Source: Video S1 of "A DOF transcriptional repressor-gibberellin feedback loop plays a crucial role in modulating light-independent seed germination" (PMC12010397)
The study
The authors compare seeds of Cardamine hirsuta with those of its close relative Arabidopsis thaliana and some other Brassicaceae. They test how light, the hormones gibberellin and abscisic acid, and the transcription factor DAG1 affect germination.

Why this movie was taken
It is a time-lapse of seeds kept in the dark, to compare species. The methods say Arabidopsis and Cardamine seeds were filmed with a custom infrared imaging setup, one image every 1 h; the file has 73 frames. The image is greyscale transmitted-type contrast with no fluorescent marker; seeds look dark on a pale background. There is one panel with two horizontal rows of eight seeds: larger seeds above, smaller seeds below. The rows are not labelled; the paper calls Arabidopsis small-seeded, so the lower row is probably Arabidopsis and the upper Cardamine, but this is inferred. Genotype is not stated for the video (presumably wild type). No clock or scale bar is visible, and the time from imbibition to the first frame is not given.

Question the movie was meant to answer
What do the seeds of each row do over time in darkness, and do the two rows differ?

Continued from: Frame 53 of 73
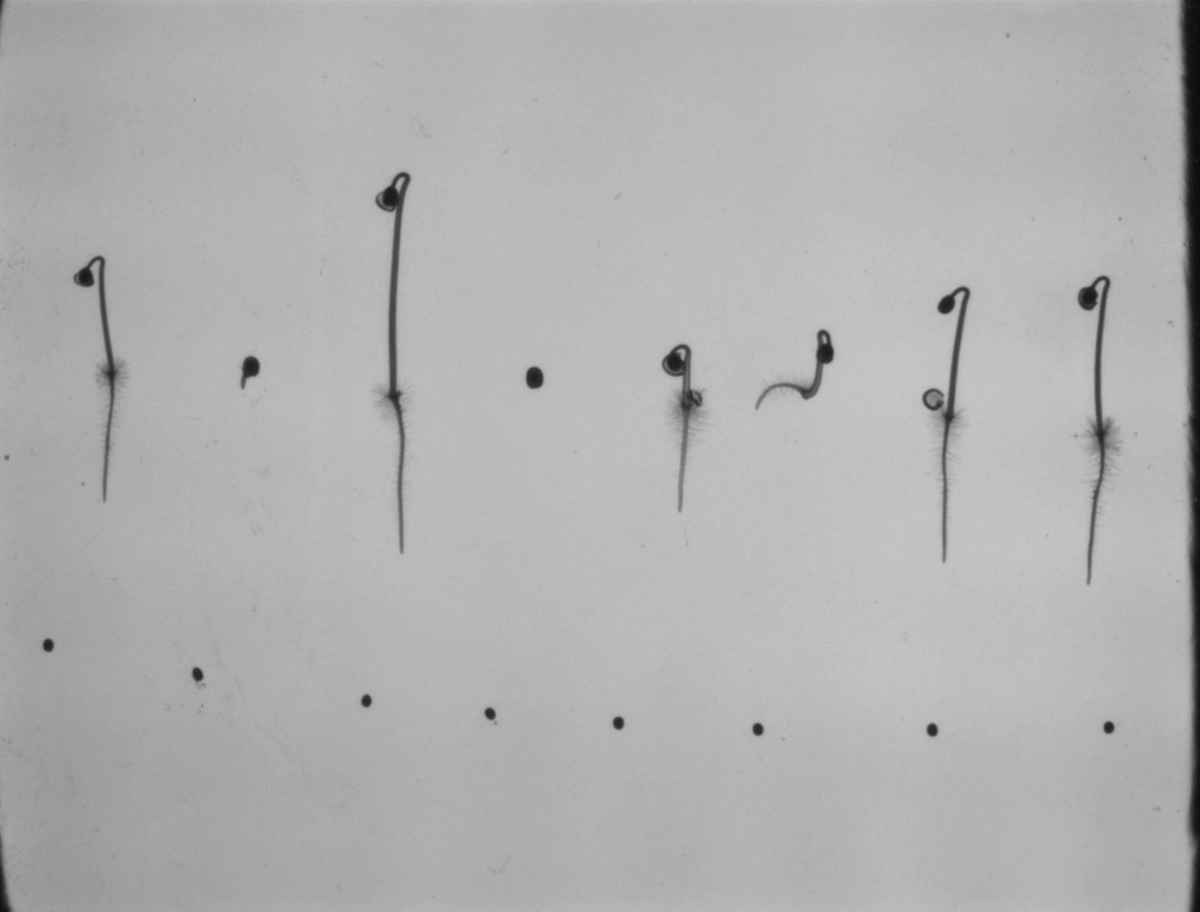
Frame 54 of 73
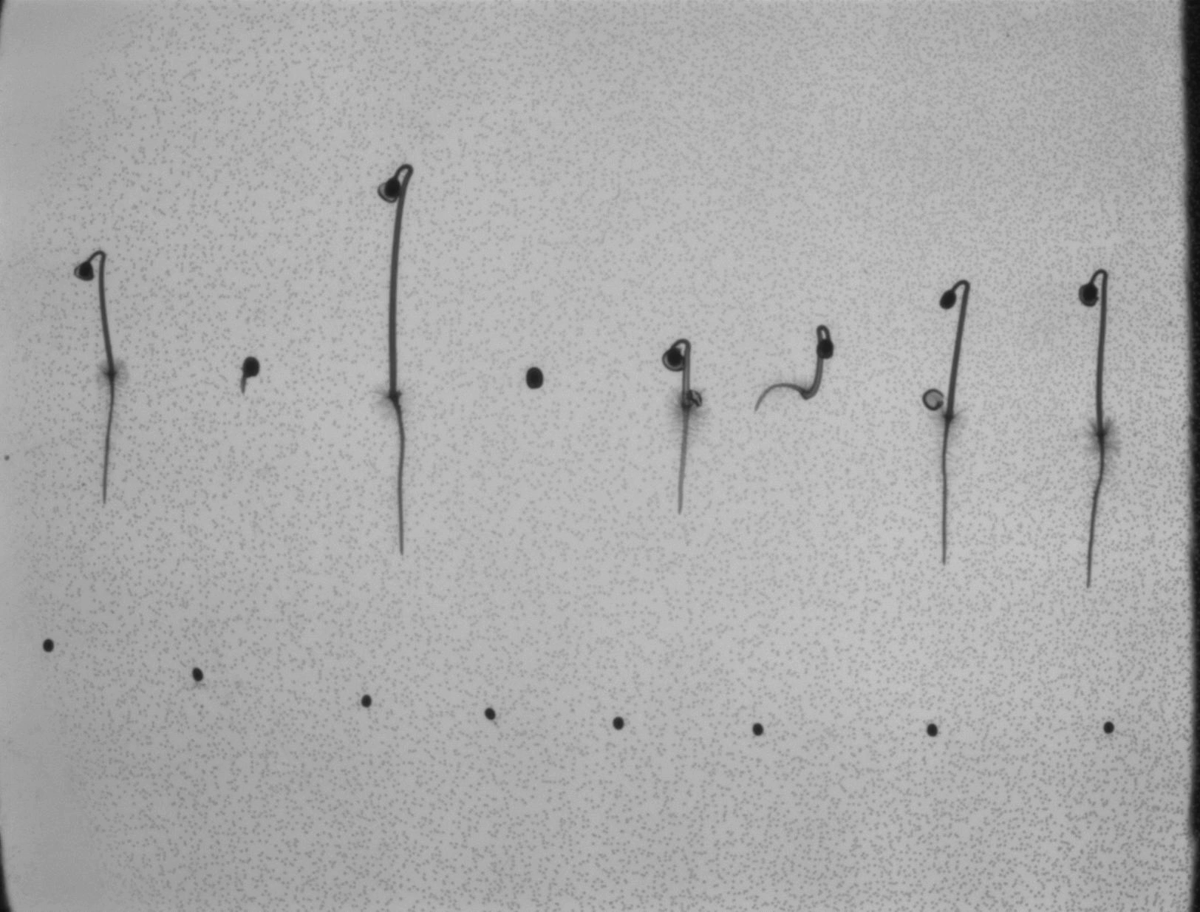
The germinated seedlings, presumed Cardamine, continue the same dark growth programme, and no further seed ruptures. Hypocotyls lift the closed hooks by another small step while junctions stay put, and root tips gain less than half as much. The third, already the tallest, adds the most height. Relative to length, however, its gain is close to that of the first, seventh and eighth, while the much shorter fifth hypocotyl gains proportionally more. That would fit a younger stem with a larger share of its cells still expanding, although one hour's step is near the measurement limit. In dark-grown Arabidopsis, elongation moves from the hypocotyl base toward the hook as cells mature; a similar progression is possible here.

The second radicle advances slightly. Root hairs look sparser only because condensation has returned, so no hair loss is implied. The fourth large seed and all eight presumed Arabidopsis seeds remain closed, still restrained or dormant.

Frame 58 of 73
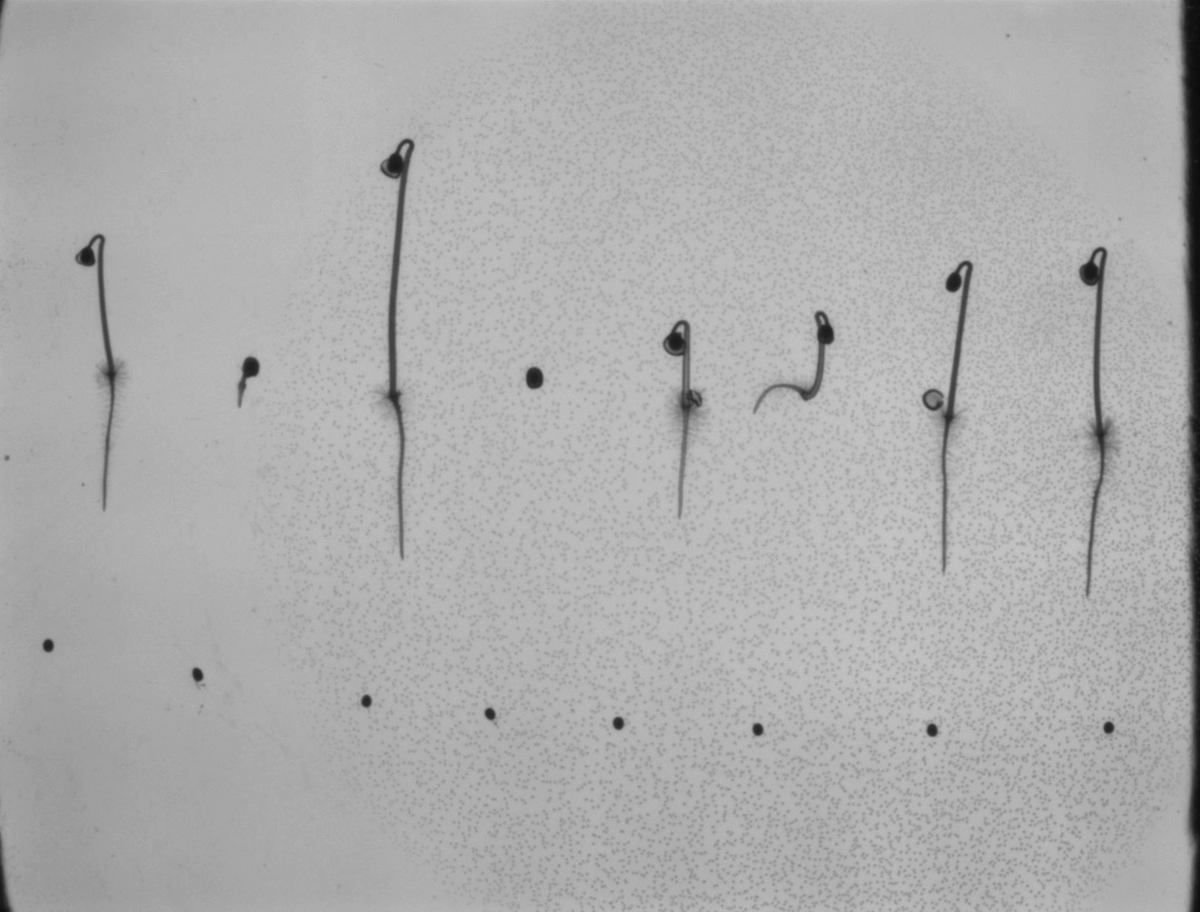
The older presumed Cardamine seedlings slow down together. Hourly hypocotyl gain in the first, third, seventh and eighth falls to little more than half of its level before the droplets returned, and the sixth slows too, while the fifth stops accelerating. A shared dip in seedlings of different ages points to a common cause. A cooler phase that also fogs the plate is likely, since day–night temperature changes alter growth in Arabidopsis [PMC7905214]. The decline began a few hours before the droplets, however, so a circadian rhythm is another possibility.

Hypocotyl elongation still outpaces root growth, about twofold in the first to about fivefold in the third, and the hooks stay closed. The fifth hypocotyl lengthens by roughly a third, against 10–15% in the taller stems, which supports the earlier suggestion that younger stems have a larger share of cells still expanding.

The second seedling, the latest to germinate, repeats its siblings' root-first programme. Its radicle gains more length than any older root, and a fuzzy thickening appears partway along it, behind a narrower bare tip, probably the start of its collet-hair collar. Late release therefore seems to delay development rather than alter its order.

The fourth large seed and all eight presumed Arabidopsis seeds stay closed. The specks below the second small seed are unchanged debris, not an emerging radicle.

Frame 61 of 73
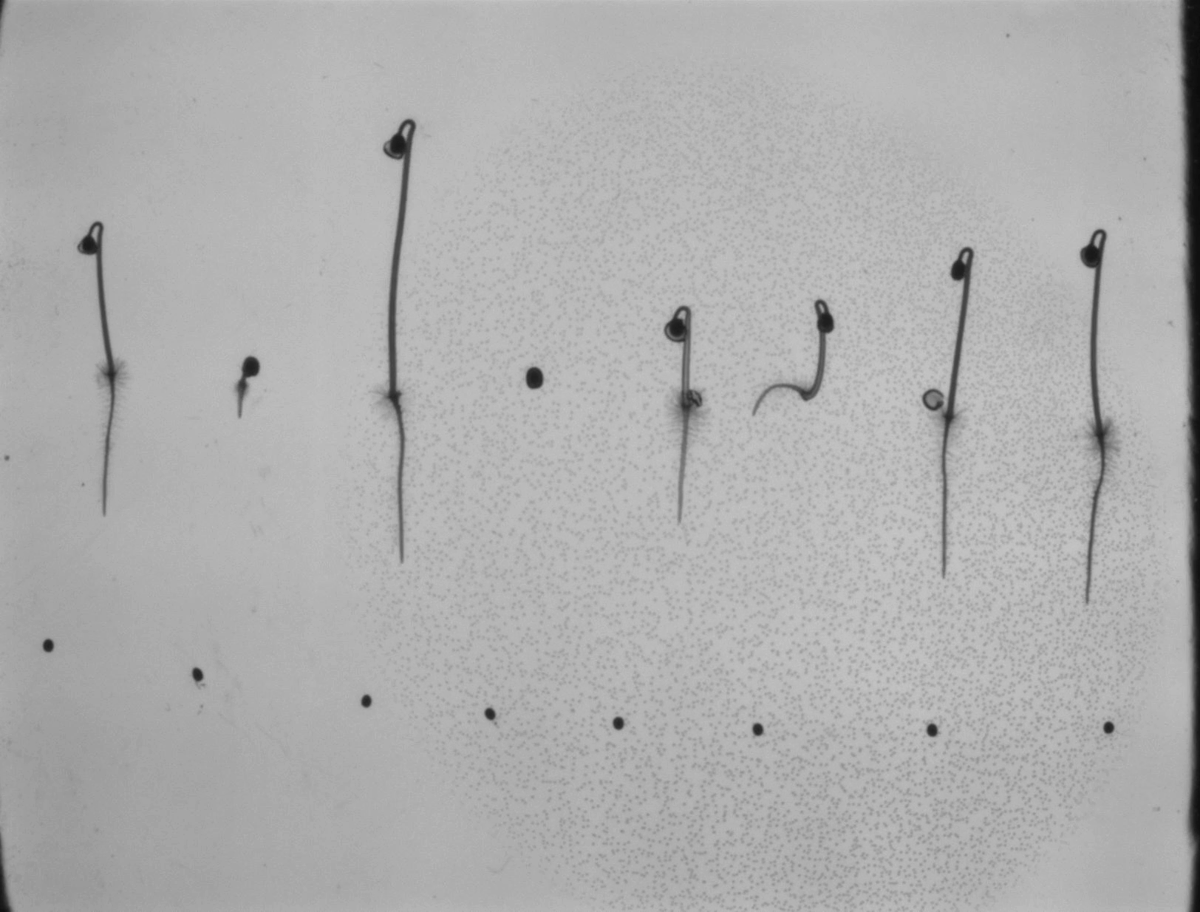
The presumed Cardamine hypocotyls keep elongating, and their hooks are now held or tightened rather than opened. This is clearest in the seventh seedling, whose coat-free cotyledons swing in against the stem over three hours, reversing the slight loosening noted earlier. With no coat to pull the tip over, slower growth on the hook's inner side is the likely cause; in Arabidopsis, auxin and ethylene maintain this asymmetry in darkness. The first and third hooks narrow slightly too.

The second seedling's collar is now a distinct hairy knot that stays near the seed while the bare tip advances, confirming the tentative collet-hair reading. Its root still outgrows every older root. In the others, shoots gain about two to six times as much as roots, and the fifth hypocotyl again leads in proportion (nearly 20%, against about 8–10% in taller stems).

The fourth large seed and all eight presumed Arabidopsis seeds remain closed, so the count stays at seven of eight against none.

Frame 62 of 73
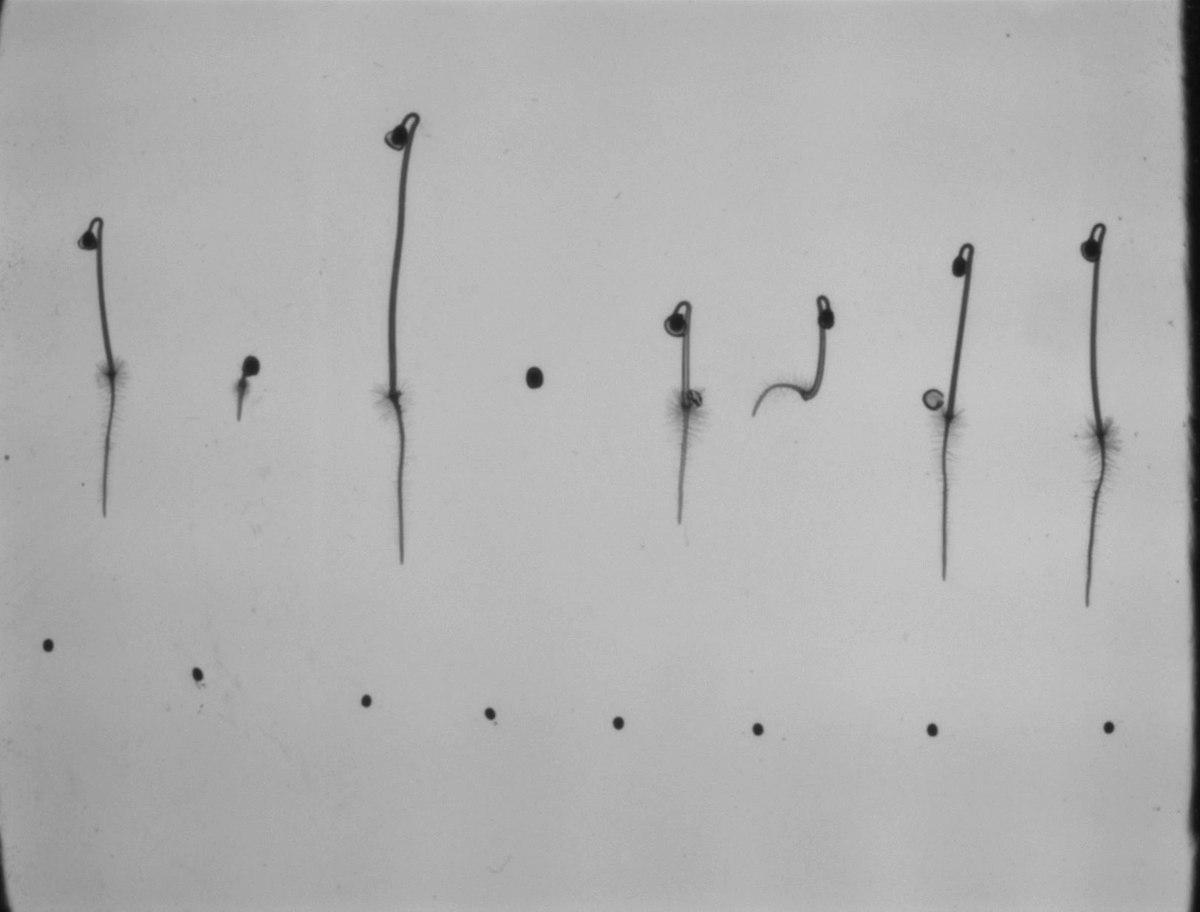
The germinated seedlings, presumed Cardamine, continue growing shoot-first in the dark. In the first, third, fifth, seventh and eighth, closed hooks rise by a small step while junctions stay put and root tips gain less. The sixth hypocotyl also rises, while its root tip creeps forward about as little as the first's and third's. The third stem's upper part leans slightly further sideways as it lengthens, which suggests marginally uneven growth on its two flanks, although a tall stem could also sag.

With condensation gone, the seventh and eighth roots show hairs grading from long near the junction to short farther down, then a bare tip. That is probably an age series: epidermal cells left behind by the advancing tip have had longer to extend their hairs. The sixth root also bears hairs along its arch, without the dense collar of its siblings. These hairs were hidden by droplets and need not be new.

The second root advances slightly. The fourth large seed and all eight presumed Arabidopsis seeds, now clearly seen, remain closed.

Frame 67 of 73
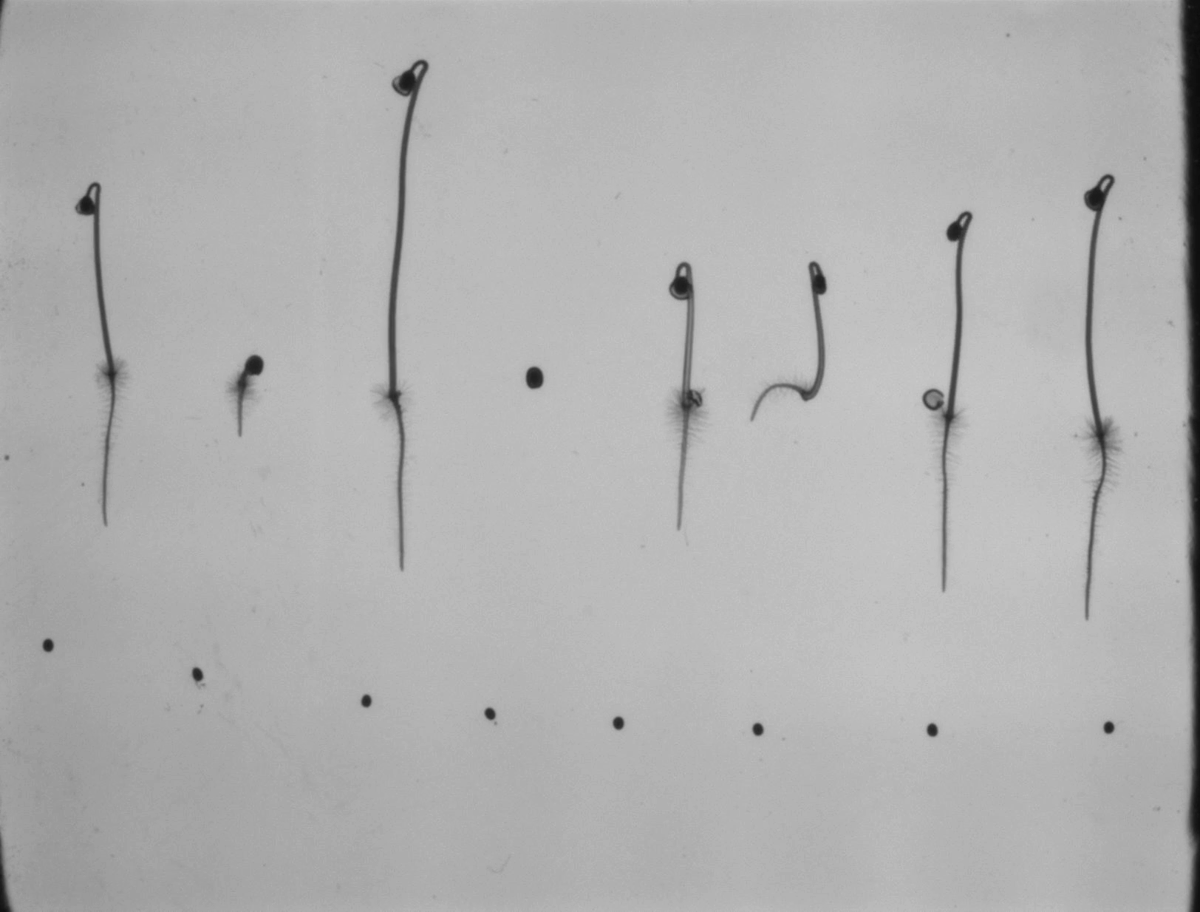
The presumed Cardamine hypocotyls speed up again, and their growing tips now sway as they rise. Hourly gains are roughly 1.4 to 1.8 times those of the droplet-covered hours in all six older seedlings, so the earlier shared slowdown was reversible rather than exhaustion of reserves; a return of warmth is likely, though an internal daily rhythm remains possible. In the third, seventh and eighth, the hook end tilts sideways and swings back between hours. The seventh's hook leans over, looks narrow and upright an hour later, then leans again. This is probably nutation, in which the faster-growing flank shifts around the stem, as described in Arabidopsis hypocotyls. Hourly frames cannot fix a period, and slight mechanical disturbance remains possible. The third stem's earlier lean is therefore more likely transient than sag, and the seventh hook's reported tightening may partly have been rotation in view.

Hooks stay closed above nearly fixed junctions. The shorter fifth and sixth hypocotyls lengthen by about 40% and a third respectively, against about a fifth in taller stems, while older roots gain much less and do not share the full recovery.

The second root extends more than any older root, and its collar hairs spread wider, continuing the root-first programme. The fourth large seed and all eight presumed Arabidopsis seeds remain closed.

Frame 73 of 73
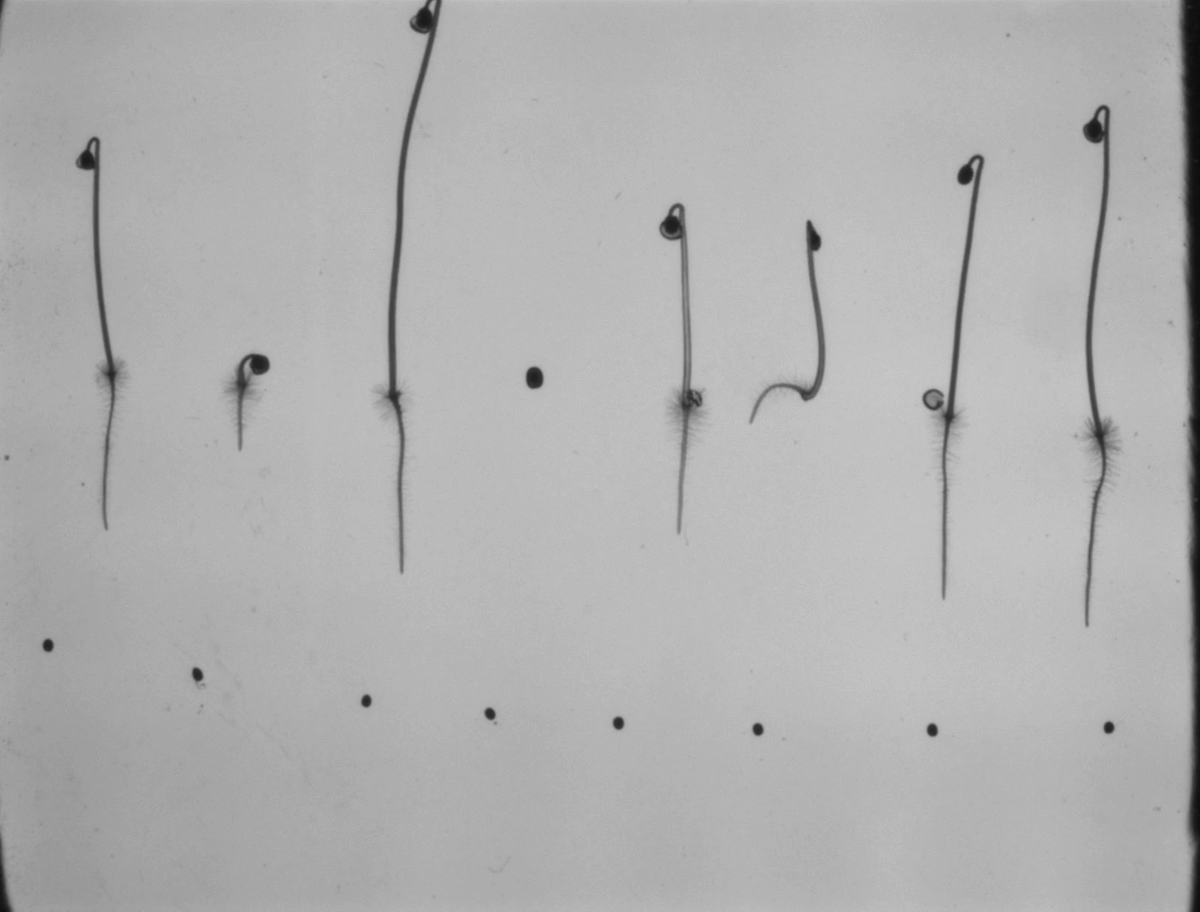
The second seedling, presumed Cardamine, is adding shoot growth to root establishment: about three hours in, its hypocotyl bows out above the hair collar, and by the end a clear arch pushes the coat sideways. Its root still lengthens more than any older root, though more slowly than before. The arch comes roughly 20 hours after its radicle emerged, which supports a fixed root-then-shoot order started by germination.

In its older siblings nearly all growth is now hypocotyl expansion. Shoots gain roughly eight to seventeen times as much as roots, the fifth again leads proportionally (over 40%), and the third's hook leaves the field. Roots have almost stalled, probably because reserves go to the shoot; dark-grown Arabidopsis roots also slow. Visible hooks stay closed, with apparent width changing partly by rotation.

The movie ends at seven of eight large seeds germinated against none of eight small ones. Presumed Cardamine therefore germinates readily without light here, while presumed Arabidopsis stays restrained throughout. A gibberellin–abscisic acid difference is plausible, but without a light control, poor viability remains untested.

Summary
Each seed's embryo must outgrow the restraint of its endosperm and coat, a balance that gibberellin tips toward germination and abscisic acid against it. In the presumed Cardamine row, the third seed's radicle emerged about 1 h into filming, the first's by about 5 h, the eighth's by 6–7 h and the seventh's by about 11 h. The sixth and fifth followed at about 20–22 h, and the second only at about 48 h. The fourth never germinated.

After rupture, roots advanced first and hair collars, probably collet hairs, formed near the root–hypocotyl junction (from about 16 h in the third). Hypocotyls in the older seedlings then arched into closed hooks (about 27–39 h). From about 39–43 h, hypocotyl elongation in these seedlings increasingly outpaced root growth, and their roots had nearly stalled by 72 h. This is a dark-grown programme in which reserves probably go to raising a protected shoot tip. Shoot growth was not even: around 53–60 h the taller hypocotyls slowed together to a little over half their peak rate, then recovered. All eight presumed Arabidopsis seeds stayed closed for 72 h. Hormones and cells were not visible, so the molecular account comes from other work.

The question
The rows differ clearly: seven of eight larger seeds germinated in darkness and formed seedlings with hooked or arching hypocotyls, whereas none of the eight smaller seeds did. Frames 5–14 show the first emergences, frames 23 and 38 the widening contrast, frame 52 the seventh emergence and frame 73 the final count.

The movie answers the behavioural question clearly for these sixteen seeds, but the species comparison only partly, because row identity is inferred from size. It does not show why the small seeds stay closed: dormancy, a light requirement, slower germination and poor viability all remain possible. Their outlines never swelled and shrank by roughly 10–17% in area, so slow drying is another possibility. Light exposure before filming is also unknown, and the temperature was probably not constant.

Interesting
1. Germination within the larger row spread over about 47 h, with one seed still closed. Variable dormancy could spread risk, but seed age or maturity could also explain it. The spread is certain, its cause is not. Film many seeds from single fruits, then test gibberellin, light and viability on the laggards.

2. The late second seedling repeated the root-then-shoot order, arching about 20 h after emergence. The sixth raised its hypocotyl on a short root, so elapsed time may matter more than root length. Confidence is moderate. Align many seedlings to rupture, and trim roots or limit reserves to see whether the switch moves.

3. Growth dipped in step across seedlings of different ages. Condensation returned for about 8 h in every 24 h (frames 6–13, 30–37 and 54–61); roots slowed during the second bout and taller hypocotyls slowed by about 40% during the third, recovering afterwards. A daily cool phase is the likeliest cause, but the third slowdown began a few hours before the droplets, so a circadian rhythm is possible. The dips are measured, their cause is not. Log temperature, repeat at constant temperature, and check whether cycles also alter germination in either species.

4. The sixth seedling, whose radicle first pointed upward, formed hairs but no dense collar like its siblings'. Collar formation may depend on orientation, surface contact or moisture. Confidence is low, with one seedling and a possibly hidden collar. Sow seeds in set orientations and humidities, and image the junction at higher magnification.

